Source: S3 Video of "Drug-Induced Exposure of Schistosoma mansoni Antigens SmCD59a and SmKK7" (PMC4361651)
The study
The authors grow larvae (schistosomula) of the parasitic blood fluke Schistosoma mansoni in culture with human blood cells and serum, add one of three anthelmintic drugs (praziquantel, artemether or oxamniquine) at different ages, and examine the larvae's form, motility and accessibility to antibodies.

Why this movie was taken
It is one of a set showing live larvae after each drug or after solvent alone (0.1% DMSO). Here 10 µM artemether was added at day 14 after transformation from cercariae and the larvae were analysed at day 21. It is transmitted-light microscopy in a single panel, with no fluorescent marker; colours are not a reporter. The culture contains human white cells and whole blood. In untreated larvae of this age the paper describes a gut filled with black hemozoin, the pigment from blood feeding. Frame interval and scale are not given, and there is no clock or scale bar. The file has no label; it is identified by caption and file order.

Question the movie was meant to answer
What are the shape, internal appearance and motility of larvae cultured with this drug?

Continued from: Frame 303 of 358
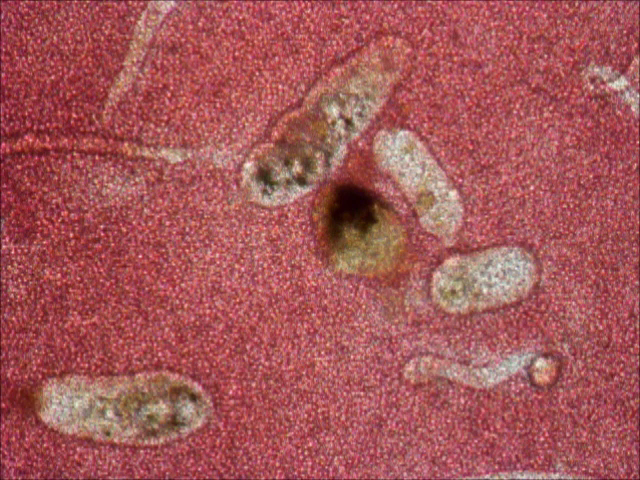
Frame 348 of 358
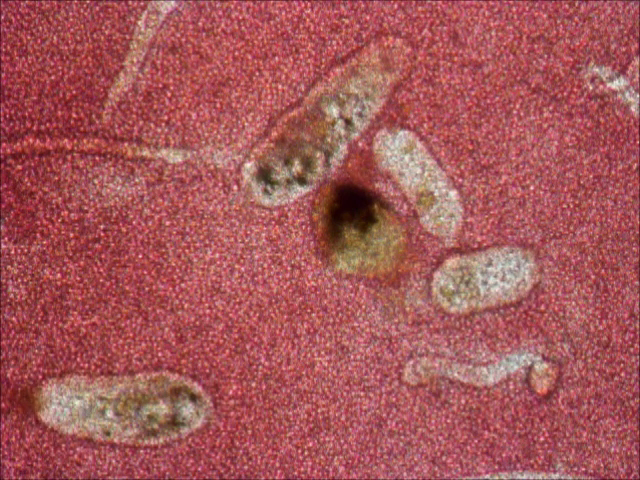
The upper pigment-speckled larva is slowly relaxing its waist: the main notch becomes shallower without moving along the body, and by the end about half of its greatest depth remains. The smaller indentation nearer the darkest end also stays. Partial relaxation was the test I set against wall collapse, so circular muscle still working in a blood-fed larva is now the better reading, though a slow elastic recovery would look much the same. Its dark clumps hardly move, so no gut churning accompanies it.

The stubby larva nearest the slender body reverses too. The border between its halves returns step by step and is visible again by late in the interval, while the brownish region spreads back toward the middle and body length stays the same. A border that sharpens, fades and sharpens again suits slow, repeated constriction or internal shifting better than swelling, though the larva's slow turning could mimic it.

The slender body's knob lengthens from a ball to a taper, swinging away from the trunk at its neck, mostly early on, and then holds. That ends its long retraction. The isolated larva stays still, so weakness looks uneven rather than complete.

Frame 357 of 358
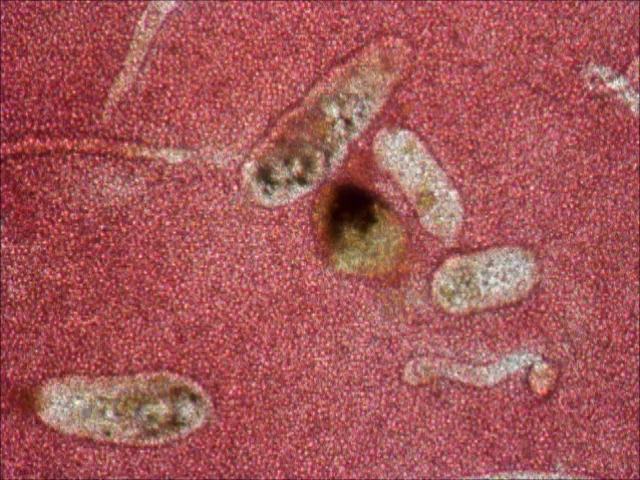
The larvae end the movie at rest, with no body-wall movement exceeding the flicker between neighbouring frames, several of which are repeats. The slender body keeps its trunk wave and its knob swung out at the neck, the stubby larva beside it keeps its internal border, and the upper pigment-speckled larva keeps a shallow remnant of its waist, neither deepening nor relaxing further. Sustained tone or relaxed muscle could each hold these postures.

Because these same animals changed shape earlier, this stillness is probably another pause rather than death. The isolated larva, with its gut clumps fixed, has shown no convincing movement throughout, so it could be resting, paralysed or dead. A week after artemether, the picture is of stubby or broad larvae with patchy pigment and slow, local, infrequent contractions, while the thin forms move more. The study's solvent-only larvae of the same age contrast strongly: they carry solid black guts, squeeze and stretch repeatedly, and push that pigment about. That supports a loss of pigment and motility with the drug, although only one field of each is shown.

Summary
Schistosomula move by setting circular against longitudinal body-wall muscle, and they feed by digesting red cells in a gut that stores heme as hemozoin. From other work, heme iron is thought to activate artemether into protein-damaging radicals [PMC6306701]. The movie has no clock and repeats many frames, so times are frame numbers and speeds are unknown. It shows the state a week after the drug was added, not the onset of its effect.

The slender body unbends from a hook (frame 1) to nearly straight (47), pulls its knob in (71), extends it partly (100), rounds it to a ball (118–182), bends its trunk into a wave (204–233) and swings the knob out at its neck (by 348). It becomes about a quarter shorter by 166, partly perhaps by tilting. The long, thin form makes one long withdrawal from the upper pigment-speckled larva (about 18–136), leaving a pale track probably cleared of red cells, holds, then comes part of the way back (158–190). These reversals, and a similar thin form in the solvent-only movie, make living larvae much likelier than cercarial tails. Their long, clear shape resembles the lung stage [PMC6375649].

Among the broad larvae, the upper one forms a waist at one fixed level, with both flanks drawn in (248–265), which has relaxed by about half at 348. The stubby larva nearest the slender body creeps and turns slowly throughout, and its internal border sharpens (by 100), fades (by 303) and returns (by 348). The isolated larva shows no convincing movement.

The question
The movie answers this largely, for the animals in view. Most of the clearly recognisable larvae are broad or stubby. The two largest hold dark pigment in scattered clumps with refractile patches, and the stubby pair show only faint brownish content (frames 1–357). None shows a continuous black gut. Motility is slow, local and uneven: strongest in the thin forms (1–233), weak in the upper larva (248–348), slight and ambiguous in the stubby pair, and not evident in the isolated one. The solvent-only larvae of the same age have solid black guts that they move about, and contract strongly and repeatedly. Very dark material covers about 8% of their field against under 1% here, and the image changes about four times as much over equal numbers of frames, though frame interval and animal density may differ. Artemether therefore goes with lost pigment and weak movement, but not with complete paralysis. Stillness alone cannot separate rest, paralysis and death, and one field per treatment is a small sample.

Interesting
1. Movement is greatest in bodies with little visible pigment. Larvae that digest less blood may activate less artemether and survive it. A thin, clear, moving form is present without drug too, so these may simply be larvae stalled at the lung stage, and confidence is low. Scoring motility against hemozoin, with and without red cells and drug, would test it.

2. The upper larva's waist forms and partly relaxes while most of its dark clumps stay in place, whereas solvent-only larvae push their black gut contents along as they contract. Body-wall muscle may survive when gut transport has failed, or the pigment may lie outside the gut lumen. I am moderately sure of the waist, and unsure of the cause. Feeding fluorescent dextran while imaging contractions, plus electron microscopy of the clumps, would separate these.

3. The stubby larva's internal border sharpens, fades and returns at nearly constant body length while the animal slowly turns. This could be slow constriction, shifting gut contents or rolling. Confidence is low. Focal stacks with phalloidin staining, or blocking muscle contraction, could distinguish them.

